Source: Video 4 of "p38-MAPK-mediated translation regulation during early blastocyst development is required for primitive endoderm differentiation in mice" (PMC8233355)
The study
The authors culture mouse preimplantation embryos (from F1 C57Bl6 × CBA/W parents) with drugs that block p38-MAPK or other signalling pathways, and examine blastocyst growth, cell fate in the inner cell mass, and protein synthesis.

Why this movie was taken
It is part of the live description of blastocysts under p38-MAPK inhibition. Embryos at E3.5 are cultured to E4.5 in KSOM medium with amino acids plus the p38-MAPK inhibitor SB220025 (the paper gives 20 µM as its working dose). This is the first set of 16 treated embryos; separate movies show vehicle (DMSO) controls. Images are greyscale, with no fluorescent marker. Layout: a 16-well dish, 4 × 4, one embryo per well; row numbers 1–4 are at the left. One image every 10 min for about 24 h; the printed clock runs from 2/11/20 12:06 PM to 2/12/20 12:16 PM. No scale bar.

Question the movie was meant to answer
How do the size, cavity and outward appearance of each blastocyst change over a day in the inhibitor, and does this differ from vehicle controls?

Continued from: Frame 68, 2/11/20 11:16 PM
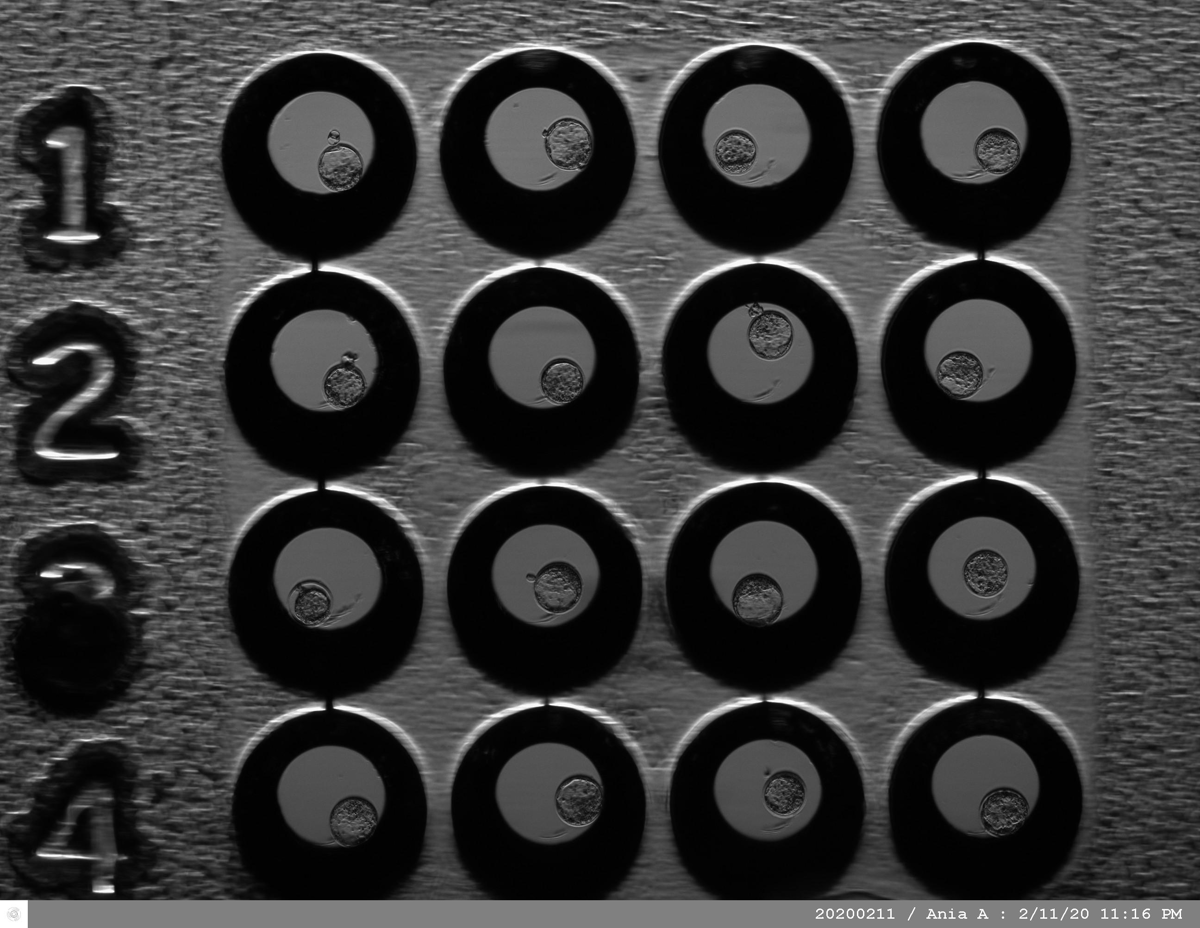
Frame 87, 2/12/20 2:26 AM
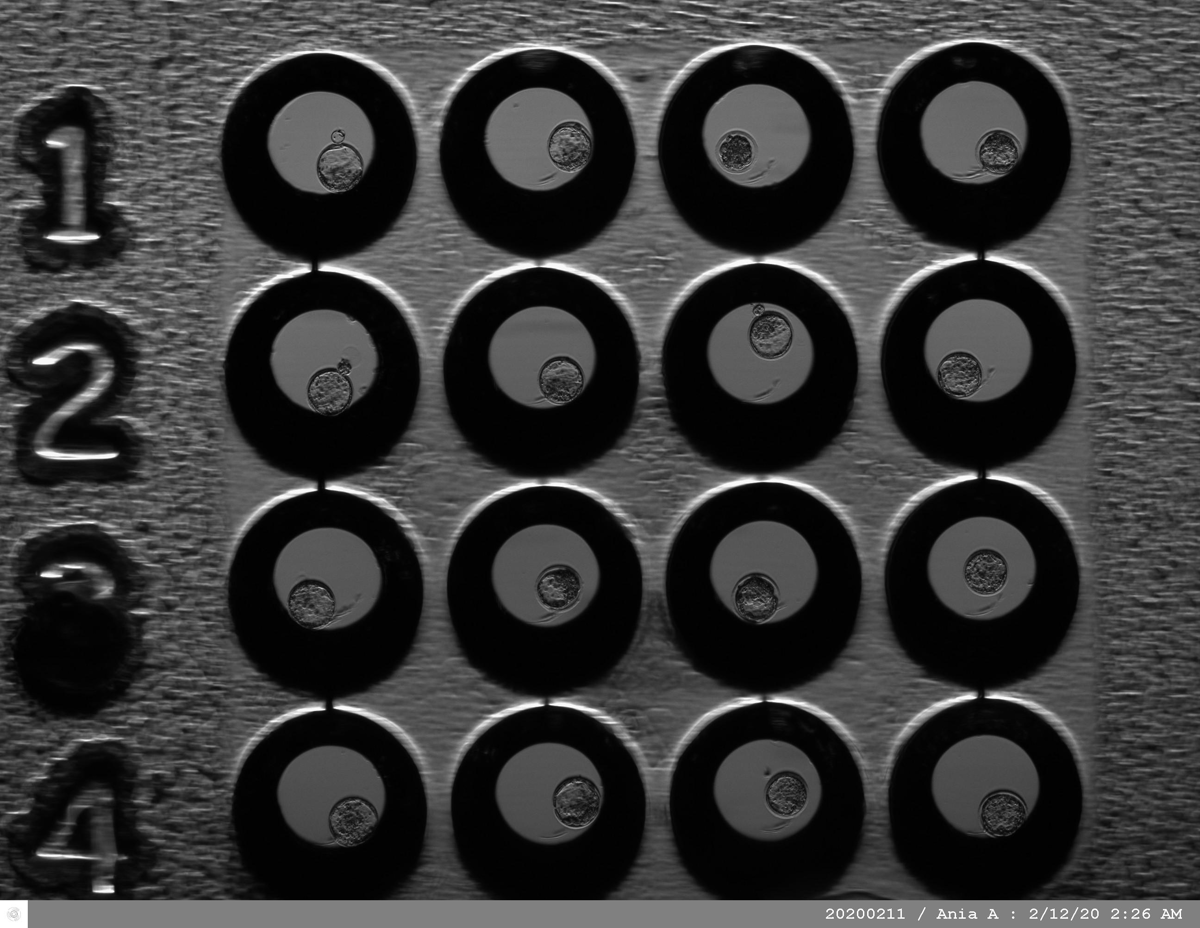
The trophectoderm is cycling between filling and sudden fluid loss, so p38-MAPK inhibition leaves pumping and resealing working while expansion remains unstable. The first embryo of row 3 refills its zona over about two and a half hours after its collapse. The second of row 3 shrinks in steps around midnight but keeps a smooth cavity. The third of row 1 contracts at about 11:20 PM into a dark, compact mass and stays so; the second of row 1 collapses by 12:16 AM and the fourth of row 1 by 12:26 AM; and the third of row 3 draws away from its zona between 1:46 and 1:56 AM.

Bodies outside the zona follow these swings. Those on the second embryos of rows 1 and 3 disappear as the embryos shrink, and one on the third of row 2 deflates as it contracts at about 1:00 AM. A body on the swollen second embryo of row 4 vanishes by 2:16 AM as that embryo narrows. This favours pressure-driven protrusion. The lobe on the first embryo of row 2 bursts at about 2:16 AM, leaving a faint shell. The first embryo of row 1 stays expanded.

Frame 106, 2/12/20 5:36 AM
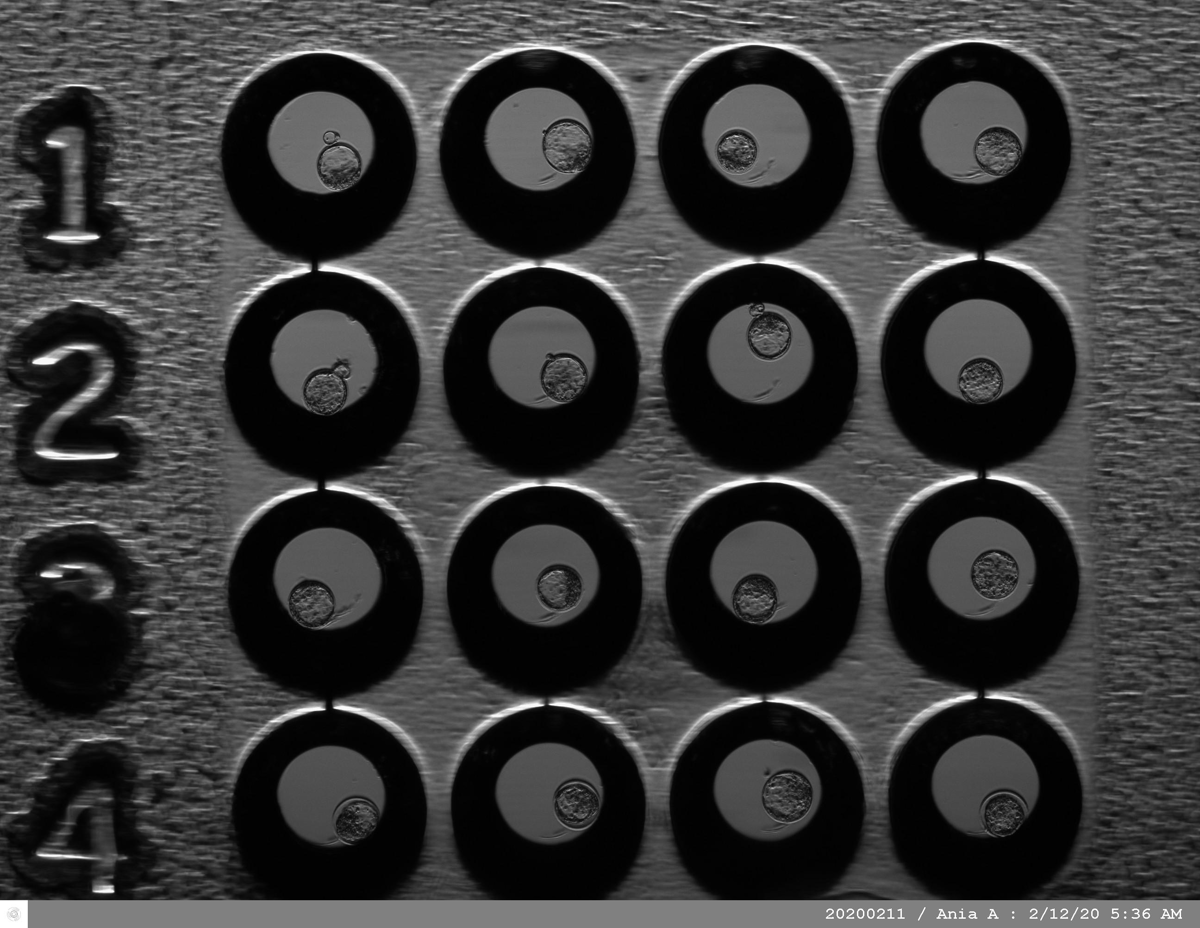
The trophectoderm keeps cycling, with pumping and resealing still working after more than 17 hours in the p38-MAPK inhibitor. The second embryo of row 1 regains the volume it lost around midnight, the third of row 1 re-forms a cavity, and the third of row 4 enlarges steadily to become one of the widest in the group. The fourth embryos of rows 1 and 3 also grow.

Abrupt losses continue: the fourth of row 2 narrows at about 3:20 AM, the first of row 4 at about 3:30 and again by 5:06 AM, the first of row 1 at about 3:40 AM before refilling, the second of row 4 by 4:16 AM and the fourth of row 4 at about 4:20 AM. Leaky junctions or contraction fit.

The body on the second embryo of row 2 appears as it swells, shrinks when it narrows near 4:00 AM, then returns, and the lobes beside the first embryo of row 2 inflate and deflate within tens of minutes. Both fit outpouchings sharing the cavity's pressure. The clear vesicle beside the first embryo of row 1 instead persists through its collapse, so it is probably sealed off. No embryo has hatched.

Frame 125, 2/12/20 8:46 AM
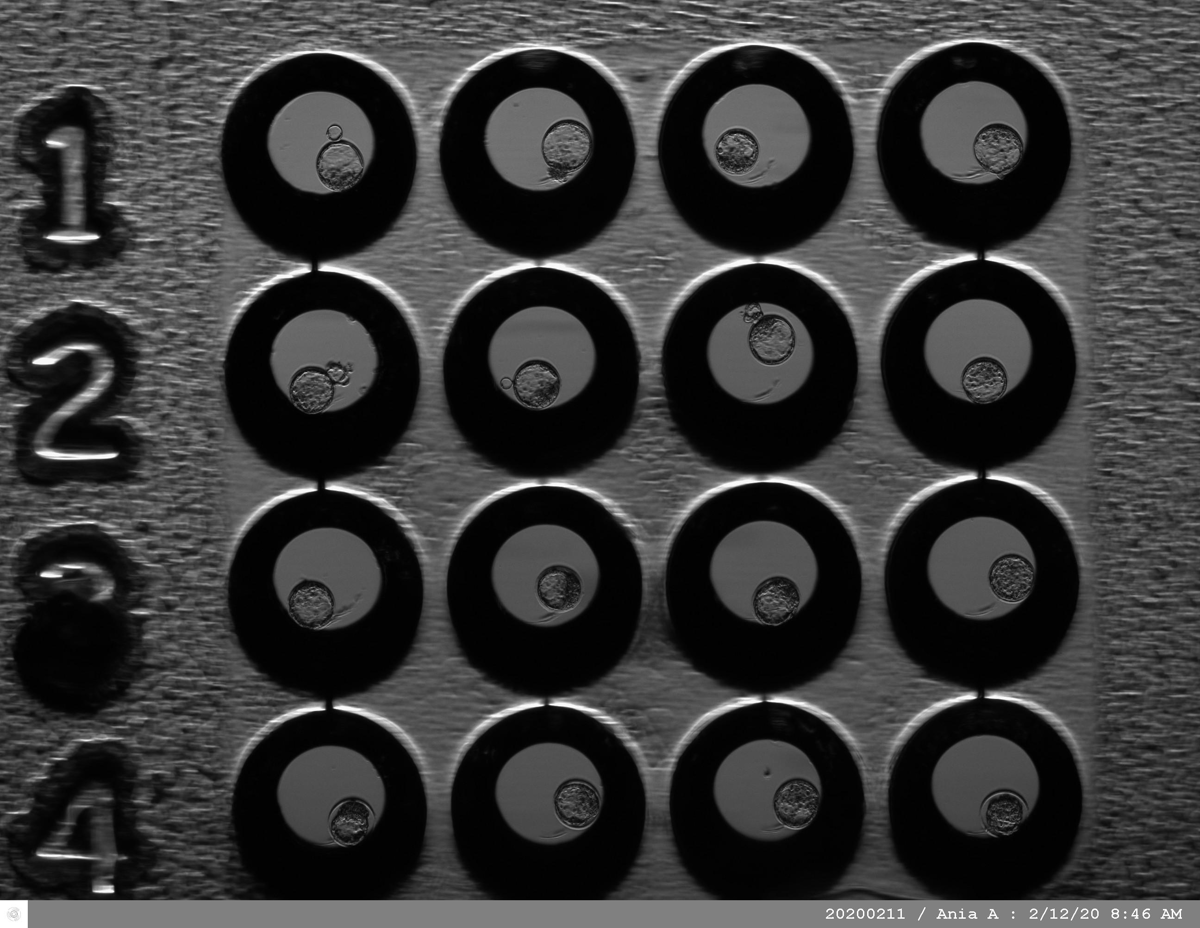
The trophectoderm still alternates between filling and fluid loss after more than 20 hours in the p38-MAPK inhibitor, so expansion is not being held across the group. The fourth embryo of row 3, swollen at 5:36 AM, shrinks in two steps by about 6:50 AM, narrowing by some 14%, and the third of row 4 collapses at about 7:00 AM. The speck that lay at the latter's edge stays behind, so it is debris. The second embryo of row 2 collapses between 6:26 and 6:36 AM, then refills from about 7:26 AM with a round vesicle at its zona. The lobes of the first embryo of row 2 deflate at 6:36 AM and re-inflate. The first and fourth embryos of row 4 are compact beneath gaps for most of the interval.

The first embryo of row 1 and third of row 2 reach wide, smooth expanded states. A dark, cellular-looking cluster bulges from the second embryo of row 1 by about 6:46 AM and persists as it enlarges; early herniation is plausible, though rolling could have exposed it. The second embryo of row 3 keeps a stable cavity.

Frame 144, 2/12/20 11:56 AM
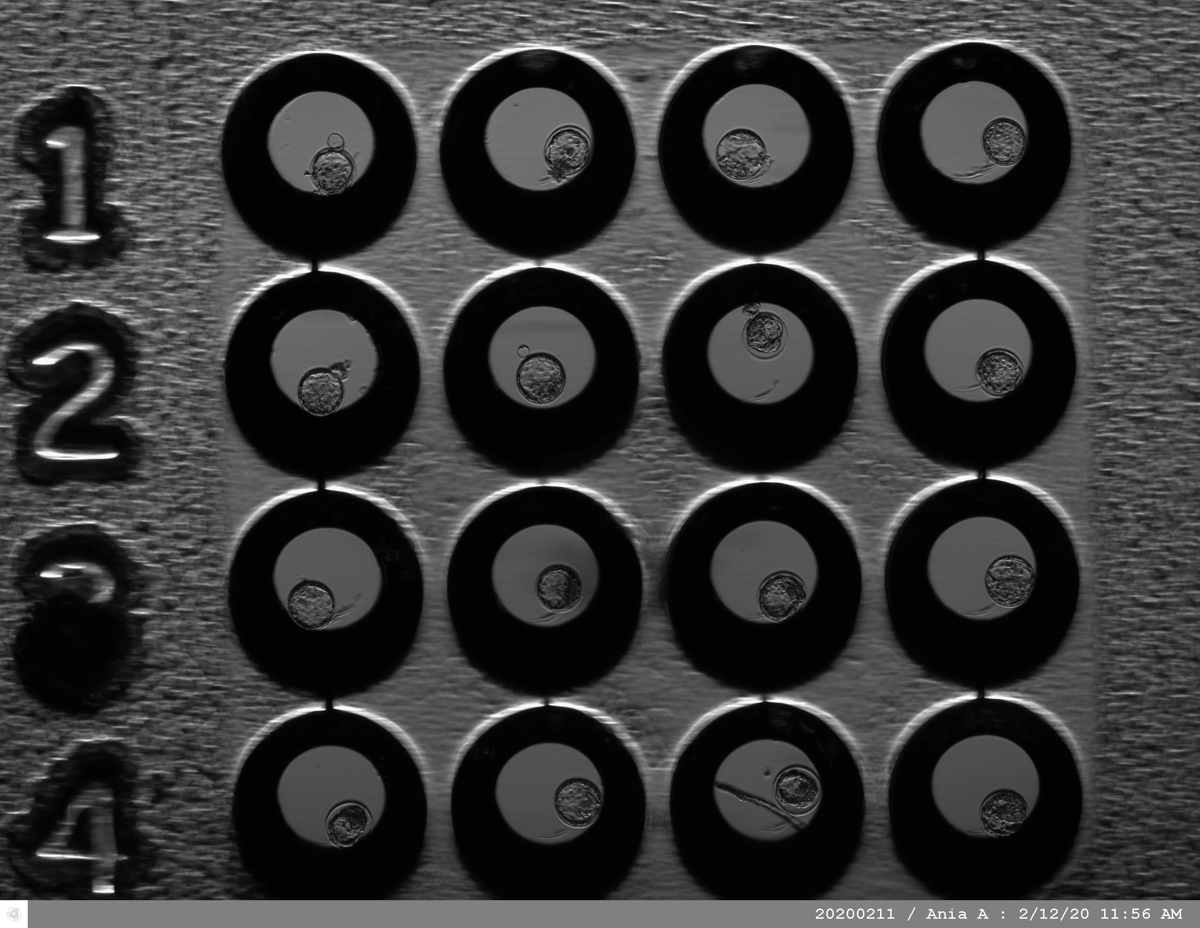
The trophectoderm is still switching between fluid loss and refilling after almost 24 hours in the p38-MAPK inhibitor, with losses faster than recoveries. The first embryo of row 2 collapses by 9:06 AM and the fourth of row 1 by 9:16 AM, each within about ten minutes, as expected for a junctional leak or contraction; both re-expand over the next few hours. The second embryo of row 1 draws in at about 9:56 AM, the third of row 2 shrinks from about 9:16 AM, and the first of row 1 contracts at 10:36 AM; all three stay compact. The third of row 3 and fourth of row 2 follow near 11:46 AM and the third of row 4 by 11:56 AM. The fourth of row 4 partly refills.

The bodies beside the first embryo of row 2 shrink with its collapse and reappear as it refills, which favours cells pushed through a zona hole. The vesicle beside the first embryo of row 1 remains while that embryo contracts. The third embryo of row 1 enlarges to become the group's clearest expander, with a cellular-looking bulge from about 11:16 AM, perhaps early herniation. No embryo has completed hatching.

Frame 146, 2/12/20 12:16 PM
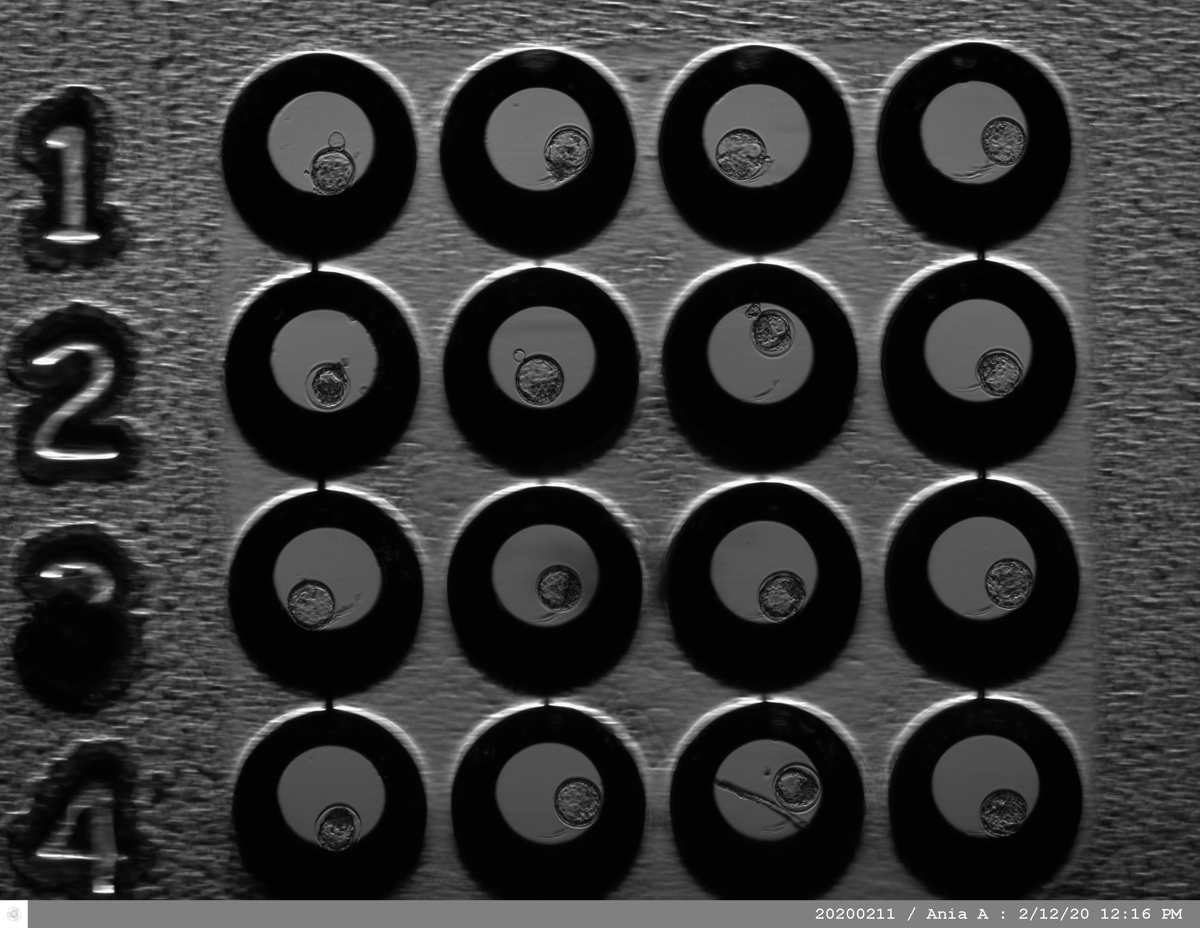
The trophectoderm of the first embryo in row 2 loses its cavity fluid again, within ten minutes: full in its zona at 11:56 AM, its cells are a compact mass with a wide gap by 12:06 PM and have not recovered at 12:16 PM. This is its second abrupt collapse this morning, so the epithelium had resealed and refilled but could not hold. A junctional leak or actomyosin contraction fits; slowed pumping would act more gradually. The bodies beside it shrink back to a small remnant, again favouring cells pushed out by cavity pressure.

The third embryo of row 1, second of row 2 and fourth of row 3 stay expanded. The first of row 4 and third of row 2 shift but remain compact, and the third of row 4 lies in a wide gap. After a day in the p38-MAPK inhibitor, blastocysts can still fill and refill, yet about half end drawn away from their zonae, with no completed hatching. ICM fate cannot be read here.

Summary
The trophectoderm pumps ions inward, water follows, and tight junctions hold the blastocoel fluid. These embryos began at or just before early cavitation and started filling at once: within 70 minutes the group was about 3% wider, and cavities in the second embryos of rows 1 and 2 had clearly grown. Abrupt fluid losses began just after 1 PM and had touched most embryos by 4:36 PM, including the first of row 1. Many refilled by 8:06 PM, when the group was about 8% wider than at the start. Overnight, embryos cycled between slow filling, over hours, and collapses often complete within ten to twenty minutes, which fits junctional leaks or contraction followed by resealing. Buds grew from the zonae of three swelling embryos from 1:26–1:36 PM, and others later; several shrank when their embryo collapsed. At 12:16 PM next day about half the embryos were drawn away from their zonae, others were expanded, and none had fully hatched. Some apparent cavity changes, such as in the second embryo of row 2 at 1:26 PM, were probably rolling.

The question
In the inhibitor, blastocysts form, fill and refill cavities but do not hold their expansion. Most end only modestly wider than they began; the third embryo of row 1 and second of row 2 gain most, and the first and fourth of row 4 gain nothing. Compared with the vehicle movies, the difference is visible. Measured the same way, as the largest circle fitting each outline, median width rose about 7% here and 6% in the second treated set, but about 15% and 21% in the two control sets. Roughly two thirds of controls end with rounded, cell-filled outpouchings beyond the zona, against six embryos here, mostly with smaller bodies, and few controls end compact. Controls also collapse now and then, so collapse itself is not peculiar to the drug. This agrees with published work: SB220025 reduced blastocyst diameter and hatching at 12 and 24 hours but had no significant effect at 4 or 8 hours (PMC3617173). The width comparison is approximate, since debris and bulges disturb some outlines, and each set was filmed on a different day.

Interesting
Collapses are faster than refilling, and embryos that fail can pump again. The first embryo of row 2 collapsed twice on the last morning, each time within ten minutes. This suggests failing junctions or contraction more than weak pumping, and treated blastocysts elsewhere let more dextran into the cavity and show broken-up TJP1 at junctions (PMC3617173). I am moderately sure. Dextran entry and junction and myosin imaging during a collapse would test it. Some early collapses came within two hours, before published size effects, so they may be ordinary pulsing.

Bodies leave the zona while embryos are still only slightly expanded, and controls make them too. Their growth from a fixed point, and retreat when the embryo collapses, favours trophectoderm squeezed through a hole, perhaps one left by sperm; fertilized mouse embryos leak through such a breach under osmotic swelling (PMC5911372). The clear vesicle beside the first embryo of row 1 outlasts its collapse, so some bodies are probably sealed off. Membrane and nuclear labels with a zona stain would distinguish these.

Neighbouring embryos collapse at different times, which argues against one shared disturbance, though the early losses cluster in the first few hours, when recent handling could contribute. Starting stage or junction maturity may set each embryo's course. This is a guess; staging by cell number beforehand, then correlating with collapse count and final ICM fates, would test it.

